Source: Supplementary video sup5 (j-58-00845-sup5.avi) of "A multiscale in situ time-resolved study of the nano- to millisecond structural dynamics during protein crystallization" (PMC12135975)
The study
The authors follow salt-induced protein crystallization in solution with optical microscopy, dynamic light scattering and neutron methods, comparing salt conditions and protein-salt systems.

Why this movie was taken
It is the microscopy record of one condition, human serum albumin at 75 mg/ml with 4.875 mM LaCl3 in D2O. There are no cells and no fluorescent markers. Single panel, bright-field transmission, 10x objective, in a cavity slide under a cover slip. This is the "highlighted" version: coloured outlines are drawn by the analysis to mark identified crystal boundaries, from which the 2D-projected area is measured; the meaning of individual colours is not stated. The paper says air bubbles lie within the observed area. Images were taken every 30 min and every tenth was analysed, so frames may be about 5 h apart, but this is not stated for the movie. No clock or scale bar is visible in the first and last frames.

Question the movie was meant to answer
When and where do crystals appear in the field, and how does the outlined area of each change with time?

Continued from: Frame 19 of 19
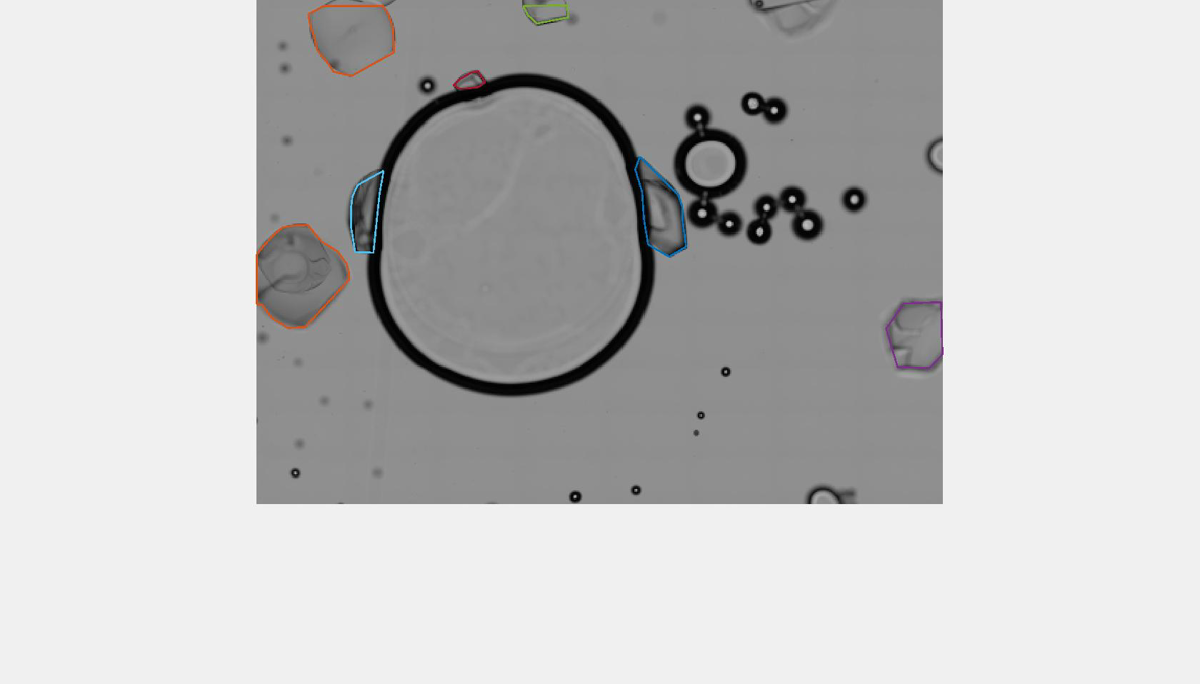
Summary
Human serum albumin is negatively charged and normally stays dissolved. La3+ probably neutralises its surface carboxylates and bridges some molecules until crystals can nucleate; with the related ion Y3+, most lattice contacts in albumin crystals are directly between proteins (PMC10698144). Frames match every tenth image of the companion half-hourly record, so they are about 5 h apart. In frame 1 no faceted crystal is recognisable, but specks already mark several later crystals. New ones kept appearing until about frame 5 (20 h after frame 1), so nucleation was early but spread out. No dense liquid patches are visible here, whereas at 4.5 mM LaCl3 dark patches fade while crystals enlarge.

Albumin then enlarged these few crystals at a falling rate. The lower upper-left crystal nearly doubled in width between frames 4 and 13 (15 to 60 h), but gained about 14% over frames 7 to 10, 4% over frames 10 to 13, 2% over frames 13 to 16, and nothing measurable by frame 19 (90 h). Depletion of albumin or La3+ toward solubility explains this best, though poisoned faces could also stall. The crystals did not visibly dissolve, but three developed internal lines that are probably cracks. The large bubble expanded from about frame 4, held at its flanks by two crystals.

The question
Partly answered. Crystals or their precursors are present by frame 2 at upper left, upper right, the left and right edges and beside the large bubble. A second left crystal follows by frame 3, the bubble's far flank and the upper speck by frame 4, and its upper rim by frame 5. No clear new crystal appears later in open solution.

Area rises early, slows through frames 10 and 13, and is nearly flat from 16 to 19. Individual area curves are less secure: outlines miss parts of crystals (the larger of the left pair, frames 4 to 17), then merge the pair (frames 18 and 19), reach a neighbouring spot (frame 13), or lose area to the field edge (frames 18 and 19). Exact onset, absolute area and thickness are not available.

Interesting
First, three of about ten crystals sit on the large bubble's rim, although the rim is a small part of the field and the smaller bubbles carry no clear crystals. The gas surface may concentrate or reshape albumin, as adsorbed bovine albumin changes conformation (PMC10137346), and so aid nucleation. Moderate to low confidence: the numbers are small, and the right-flank crystal was first seen just clear of the rim. Compare degassed drops with drops of controlled bubble area, with and without surfactant.

Second, a smaller and a larger crystal gained similar absolute width over frames 7 to 10, and the larger one's width approached its limit roughly exponentially, with a time constant near 16 h. This suggests that attachment at faces, fed by a shared, declining supersaturation, limited growth more than local depletion. Low confidence, from two crystals: track face velocities in gently stirred and still drops while measuring dissolved albumin. Adding fresh albumin at the plateau would separate depletion from poisoning.

Third, crystals gained internal lines as growth ended: the left-flank crystal by frame 13, the right-flank and smaller left crystals by frame 16, then the right-flank crystal and the left pair again in frame 19. Several appeared within half an hour and persisted, too fast for growth steps, and crystals on the bubble at 4.5 mM also darken and become lined late. Strain in the hydrated lattice is likely. A guess is that slow water loss both expands the bubbles and stresses the crystals. Moderately confident in cracking, low in its cause: compare sealed and oil-covered drops, with focal stacks and X-ray diffraction for mosaicity.

